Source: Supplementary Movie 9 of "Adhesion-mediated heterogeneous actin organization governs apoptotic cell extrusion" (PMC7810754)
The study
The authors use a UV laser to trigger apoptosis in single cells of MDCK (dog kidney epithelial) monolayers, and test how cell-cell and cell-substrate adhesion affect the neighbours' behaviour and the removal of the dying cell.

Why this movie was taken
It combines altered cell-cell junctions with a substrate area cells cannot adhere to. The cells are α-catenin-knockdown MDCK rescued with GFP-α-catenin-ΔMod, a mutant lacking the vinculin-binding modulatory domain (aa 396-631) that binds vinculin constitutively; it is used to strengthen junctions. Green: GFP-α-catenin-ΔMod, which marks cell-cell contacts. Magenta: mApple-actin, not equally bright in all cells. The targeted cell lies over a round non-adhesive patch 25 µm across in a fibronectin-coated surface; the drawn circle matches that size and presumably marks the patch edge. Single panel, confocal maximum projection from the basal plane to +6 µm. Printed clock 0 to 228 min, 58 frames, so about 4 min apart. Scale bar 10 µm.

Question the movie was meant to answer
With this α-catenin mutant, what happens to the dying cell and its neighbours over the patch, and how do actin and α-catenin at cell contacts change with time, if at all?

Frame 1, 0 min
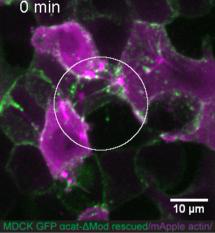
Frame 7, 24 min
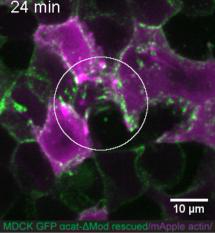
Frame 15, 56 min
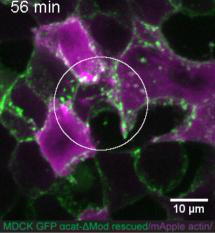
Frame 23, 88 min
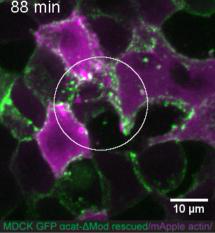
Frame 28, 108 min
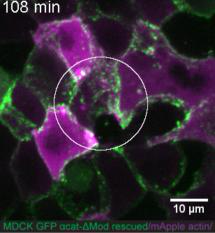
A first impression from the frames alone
Closure drifts toward the patch edge and finishes just inside it. Seen: the unlabelled area starts nearer the patch centre, and its middle moves toward the lower rim as it shrinks. The final vertex forms about 3 µm inside the drawn circle and stays there from about frame 41 to 58. The brightest, longest-lived actin is in the left neighbour's tip at this site, next to surface where cells can adhere. Inference: the neighbours may close where a contact can pull against nearby integrin anchorage, so the adhesive boundary would set the closure point. Centripetal tightening around the target would predict closure nearer the original centre. This is one example, and the left neighbour's position alone could explain it.

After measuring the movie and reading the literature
Dying cell sealed off-centre, near patch edge
In one movie (1 event), cells around a dying cell sealed the space at a point near the edge of a non-sticky patch; the dying cell already reached that edge at the start and the far-side neighbours did most of the moving, but why is untested.

The tests needed to show that rim adhesion sets the closure point (adhesion or force imaging, and repeats on 25 µm patches) cannot be run here, so the cause stays open. What follows rests on one event.

A dying epithelial cell on a 25 µm non-adhesive patch is removed and its neighbours meet near the patch edge. The end state is seen: the circle fits D = 24.9 µm, tissue drift is at most about 0.6 µm, and the meeting point lies about 3 µm inside the circle at frames 40-49 and about 2 µm at the end. Part of that late creep may be a 0.3-0.4 µm shared image shift.

The drift is weaker and less gradual than described. At time zero the target was already 6.6 µm off-centre, with its lower end on the rim. Its distance from the patch centre rose by only about 0.5-1.1 µm in 108 min, although area halved within the first 36 min. The remaining shift came between frames 28 and 40, as the upper side swept in. Along one line the upper limit moved about 8 µm, while the lower limit moved at most about 2 µm before the last slit. The lower neighbours' junction spot was pulled in by about 2 µm and sprang back. The vertex lies inside the original footprint, at the end that touched the rim from the start.

This is best described as one-sided closure of an eccentric target. Why the lower border moved least is untested. Substrate adhesion is a candidate, since the paper shows focal adhesions, radial cables and traction at patch rims. But this movie has no adhesion or force signal, and the bright tip belongs to a cell that is bright everywhere.

Counts do not support a rule. Of five other movies opened, one shows completed closure on a patch (10 µm, wild type), and it ends roughly centrally by eye (0 of 1). The one still series of the same mutant, on 15 µm, shrinks near the centre, though its residual actin later sits towards one neighbour (Fig. 7c). The eccentric knockdown target in Movie 8 does not move to the rim. Movies 4 and 7 do not close. Size and genotype differ, so these cannot refute a rule for 25 µm patches either.

The source does not report closure position in the parts read, but does report rim-anchored cables. Vedula et al. described anisotropic closure over non-adherent gaps, with cables over the gap on one side and substrate-bound cables on the other. What is left as new is one measured end position. A useful test would plot vertex against starting target position over many patches, with fibronectin and paxillin recorded.

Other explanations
(1) Integrin anchorage at the rim sets the closure point (about 20%). For: the paper shows focal adhesions and radial cables at patch rims (Fig. 6b) and traction there (Fig. 6d); the least mobile side is at the rim; in Fig. 7c the bright actin left after closure ends about half a radius towards the right neighbour at 113 min (by eye). Against: no adhesion or traction signal in this movie; the rim runs all the way round, so anchorage alone does not pick this side; 0 of 1 other closing patch movie, and the one still series of the same mutant (Fig. 7c, 15 µm) has its shrinking hole within about 0.2 R of the centre at 22-29 min (by eye).
(2) The bright left neighbour pulls the vertex to its own tip (possible contributor, about 30%, overlapping the above). For: persistent bright tip from frame 28. Against: the cell is bright everywhere, so brightness is not tension.
(3) Artefact of drift, circle placement or dim neighbours (about 10-15%). Drift is bounded at about 0.6 µm. Circle placement cannot be checked without the fibronectin image; in Movie 6 the circle measures about 11.9 µm against a stated 10 µm. The lower-right border is uncertain.

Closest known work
PMC4309897 (Vedula 2015; passages opened), nearest: 100 µm non-adherent gaps closed by HaCaT keratinocytes close anisotropically, with cables over the non-adhesive area on one side and cables still connected to the substrate on the other. Same: one-sided closure over a non-adhesive gap. Differs: empty large gap, no dying cell, other cell type. Left as new: only the measured end position in one extrusion event.
PMC7810754 (source; opened): rim-anchored cables and edge traction; closure location not reported in what was read.
PMC8126771 (opened): asymmetric neuropore closure explained by tissue geometry rather than local tension; much larger mouse tissue.
PMC4510701 (opened by keyword only, no matching passage): gap geometry and closure.
PMC10709429 (abstract only): obstructed cortical flow makes cytokinetic ring closure asymmetric.

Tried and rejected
Centroid tracking after frame 28 failed because the mask merged with a dim right neighbour. Tracking of the green dot in the dying cell was lost after about frame 30. The lower alpha-catenin spot track jumps to another spot at frames 42-44. Automatic circle detection failed on Movies 6 and 7; Movie 6 was refitted, Movie 7 was not. Movie 6 closure was judged by eye; its dark hole is transiently off-centre near frame 17, about 0.35 R by eye, before the late ring looks central. Movie 8 is an eccentric, non-closing comparison: nucleus 0.39 R off-centre at frame 1, 0.21-0.29 R later. Stage drift rejected as the main cause.

